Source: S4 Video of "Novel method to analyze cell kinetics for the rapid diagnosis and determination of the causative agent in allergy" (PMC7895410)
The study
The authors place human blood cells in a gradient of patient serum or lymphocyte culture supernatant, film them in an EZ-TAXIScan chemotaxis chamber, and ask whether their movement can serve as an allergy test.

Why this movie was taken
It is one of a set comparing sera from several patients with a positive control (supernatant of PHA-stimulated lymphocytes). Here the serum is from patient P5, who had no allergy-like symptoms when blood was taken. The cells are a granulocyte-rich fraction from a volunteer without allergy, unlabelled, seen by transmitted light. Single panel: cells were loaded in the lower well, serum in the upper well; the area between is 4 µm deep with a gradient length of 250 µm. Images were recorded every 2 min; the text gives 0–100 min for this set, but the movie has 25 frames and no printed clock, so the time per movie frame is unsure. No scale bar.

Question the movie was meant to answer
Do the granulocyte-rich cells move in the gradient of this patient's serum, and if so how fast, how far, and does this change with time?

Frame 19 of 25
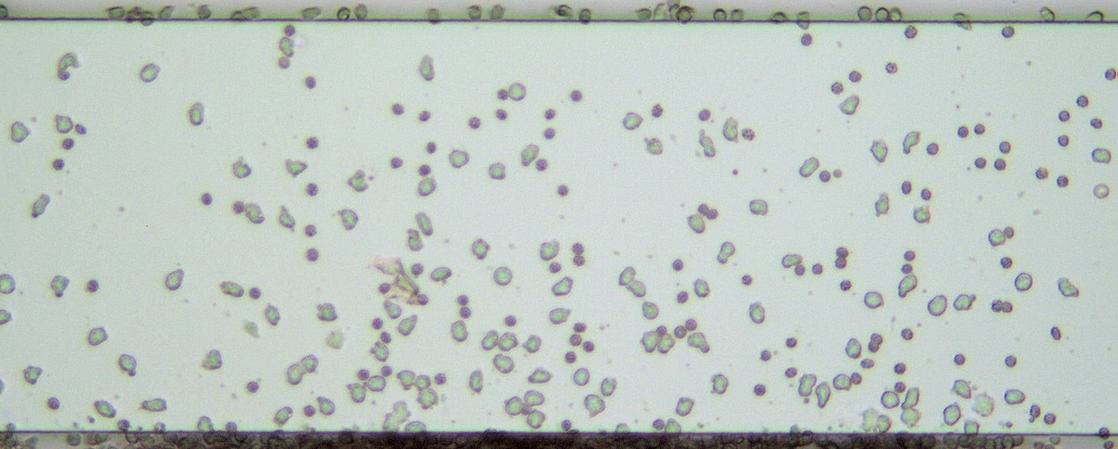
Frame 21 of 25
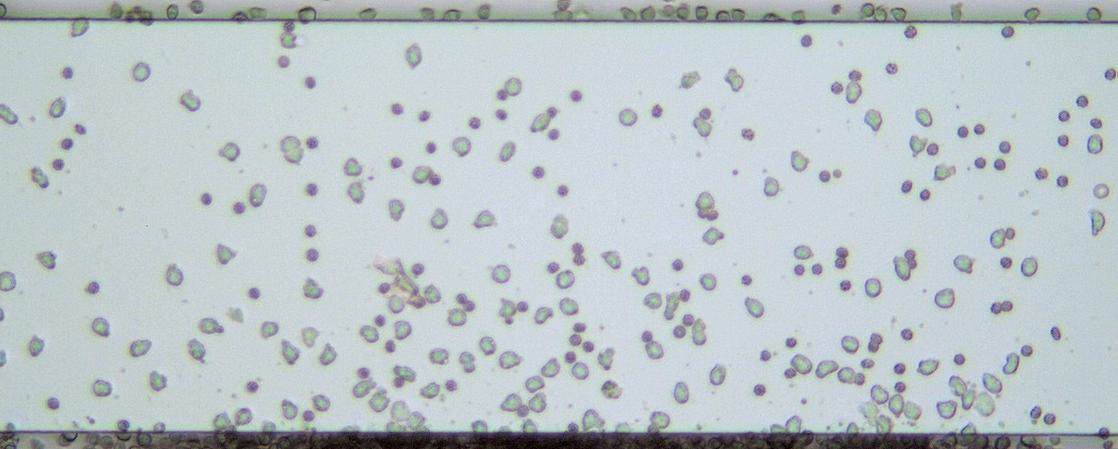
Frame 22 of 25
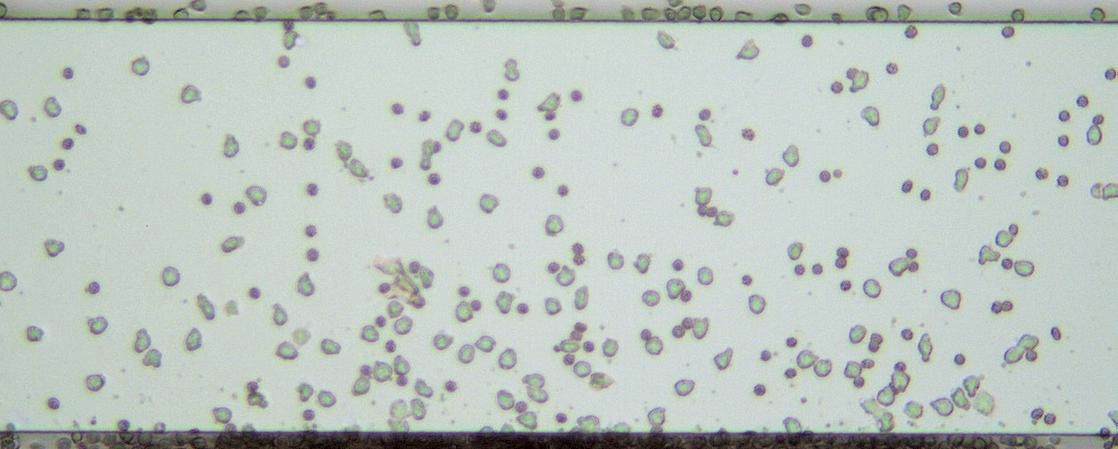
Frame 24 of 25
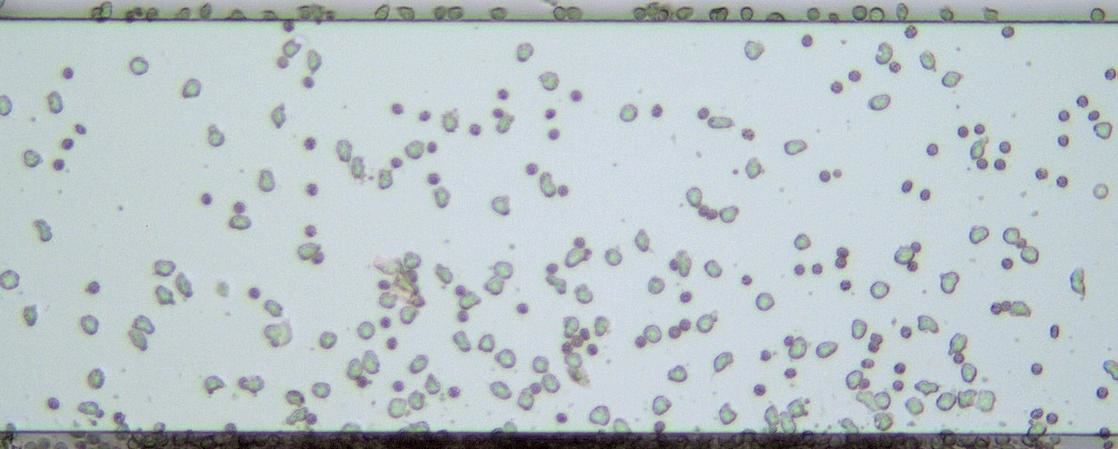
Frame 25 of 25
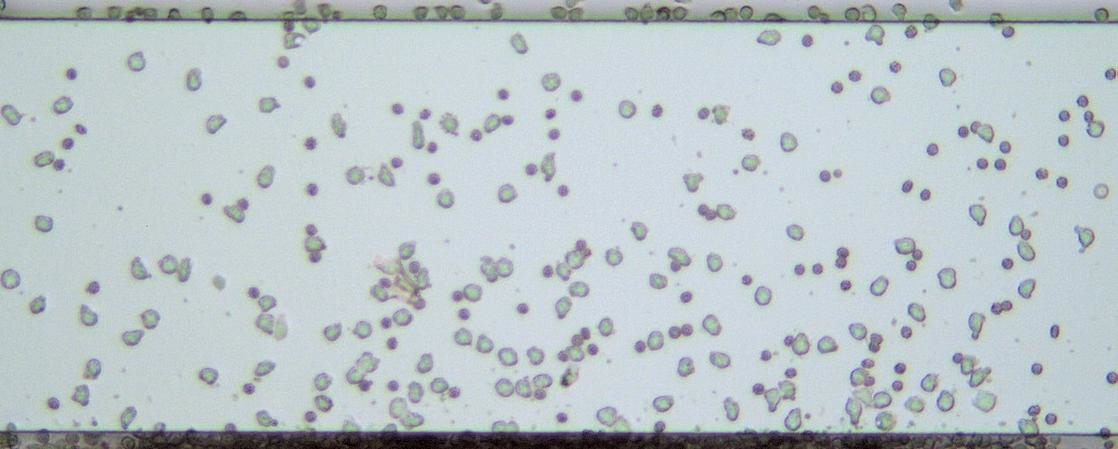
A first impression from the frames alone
A dark, coarsely granular, brownish cell enters late and travels mostly across the gradient, not up it. Seen in frames: a cell unlike the smooth-rimmed granulocytes appears at the entry in frame 20. It is dark and speckled in frame 21, thin, tan and stretched in frames 22-24, and compact with a dark patch again in frame 25. It gains a little toward the serum at first, then shifts sideways by a fairly steady amount each frame (about 6 µm, my estimate from the close-up), with almost no further gain, while granulocytes beside it are nearly still. The earlier notes do not mention it. Inference: it could be another leukocyte such as an eosinophil or monocyte, a cell that has taken up red-cell material, or a dying granulocyte. Each would matter for a mixed granulocyte fraction used as an allergy test, because a cell type with different steering would be averaged into the population speed. Its identity cannot be read from transmitted light.

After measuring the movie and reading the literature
One odd tan, grainy cell moves sideways
One tan, grainy cell without the usual dark outline enters the film late and moves more sideways than toward the serum, but it is a single cell of ordinary speed, and transmitted light cannot tell whether it is an altered granulocyte or another cell type.

A granulocyte preparation from blood is mixed, and a chemotaxis test that averages a few cells could be affected if some steer differently. The first reader proposed one such cell. The tests that would identify it (nuclear, viability and lineage markers) are absent, so what follows is about one cell of unknown identity.

The cell exists. It is absent from the terrace in frames 17-19, appears near the entry in frame 20 and can be followed to frame 25. By eye it lacks the dark outline of the granulocytes around it. In frames 22-24 it is among the brownest objects in the film (red-minus-blue up to 0.075; 99.5th percentile 0.048), though not in frame 20, and in frame 25 it carries a patch darker than a red cell. Its core and rim brightness are not unusual. It moves 31 µm sideways and 19 µm toward the serum. Neither drift nor bulk flow explains this: the frame is stable and two nearby red cells stay put in frames 20-22.

The contrast with its neighbours is overstated. Its steps of 5-12 µm sit between the 47th and 92nd percentiles of surrounding cells (median about 5 µm; 251 of 310 detections linked). The sideways phase is three steps, partly in contact with a granulocyte. Five steps of one cell cannot establish different steering.

Two other rimless pale cells in the film travel tens of µm; one of the two is tan, and neither has dark grains. In S5, one rimmed cell in frame 20 is replaced at the same place by a tan, tailed, rimless cell in frame 21, then a pale disc. That this is one granulocyte changing state is inferred across a frame gap. Against using it as a model, it barely moves, lacks the dark grains, and its tint before the change was not consistently low. An altered granulocyte is still my best guess (about 40%), ahead of a phagocyte with ingested material, an eosinophil, or towed debris.

The parts of the paper read do not mention such cells or a purity or viability check, and velocities come from 10-16 randomly selected cells. Figure 1, the figure of this experiment, shows only thumbnails and means. The nearest paper opened filmed migrating neutrophils that stop, change shape and burst (PMC7448108); here the odd cell is displaced, but why is unknown.

Overall: a real single cell with ordinary speed, undecidable identity and no tested mechanism. Low interest without markers and more examples.

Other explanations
Monocyte or other phagocyte carrying red-cell or other debris, about 21%. For: discrete dark patch; red cells and debris are plentiful. Against: patch in frame 25 is darker than a single red cell; uptake not seen.
Eosinophil, intact or degranulating, about 19%. For: coarse grain and tan tint; a Lymphoprep granulocyte layer normally holds some eosinophils (established knowledge). Against: a few percent would be expected but only one such cell is seen; it loses grain in frames 22-24.
Debris or dead cell pushed or towed, about 15%. For: touches a granulocyte in frames 22-24; nearby red cells are displaced once granulocytes reach them. Against: its two largest steps (frames 20-22) come before clear contact, and it changes shape. Frames are too far apart to exclude contact between them.
Ordinary granulocyte overlapping a red cell or out of focus, about 5%. Against: no dark rim in six frames, tan not purple, neighbours sharp.
Distinct steering: not testable from five steps of one cell; no null comparison of path direction with individually tracked neighbours was made.

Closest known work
Nearest paper opened: PMC7448108 (passages). Live imaging of human PMN chemotaxis then death: cells stop migrating, change shape, then membranes burst and DNA is released. Same: migrating granulocytes becoming abnormal in a chemotaxis chamber. Differs: fMLP/PMA and dyes; changed cells no longer migrate, whereas the S4 target is displaced. What is left: one unidentified tan cell that moves, which is an anecdote and not a new result.
Seen only as search openings, not opened: PMC13419584 (motile anuclear neutrophil cytoplasts in lung capillaries), PMC13105093 (cytoplasts after vital NETosis), PMC9180302 (eosinophil cytolysis), PMC9630475 (EZ-TAXIScan of infected neutrophils with impaired chemotaxis). These are leads, not tests.

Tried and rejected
Yellow-index blob search over all frames was dominated by debris and fixed objects; it listed the target only in frames 21 and 23. One segmentation run gave no output; the next caught the target only in frame 21. The watershed in a check assigned a wrong, merged object to frame 20, so that row was discarded; disc values from a check replace it. A second dark cell at about (258,398), (277,398), (295,397) in frames 22-24 seemed to run sideways too, but in close-up is a rimmed granulocyte, perhaps touching a red cell. A darker S5 cell near (202,276), frames 20-25, has a rim and is nearly stationary; not counted. Core and rim brightness did not separate the target from other cells.

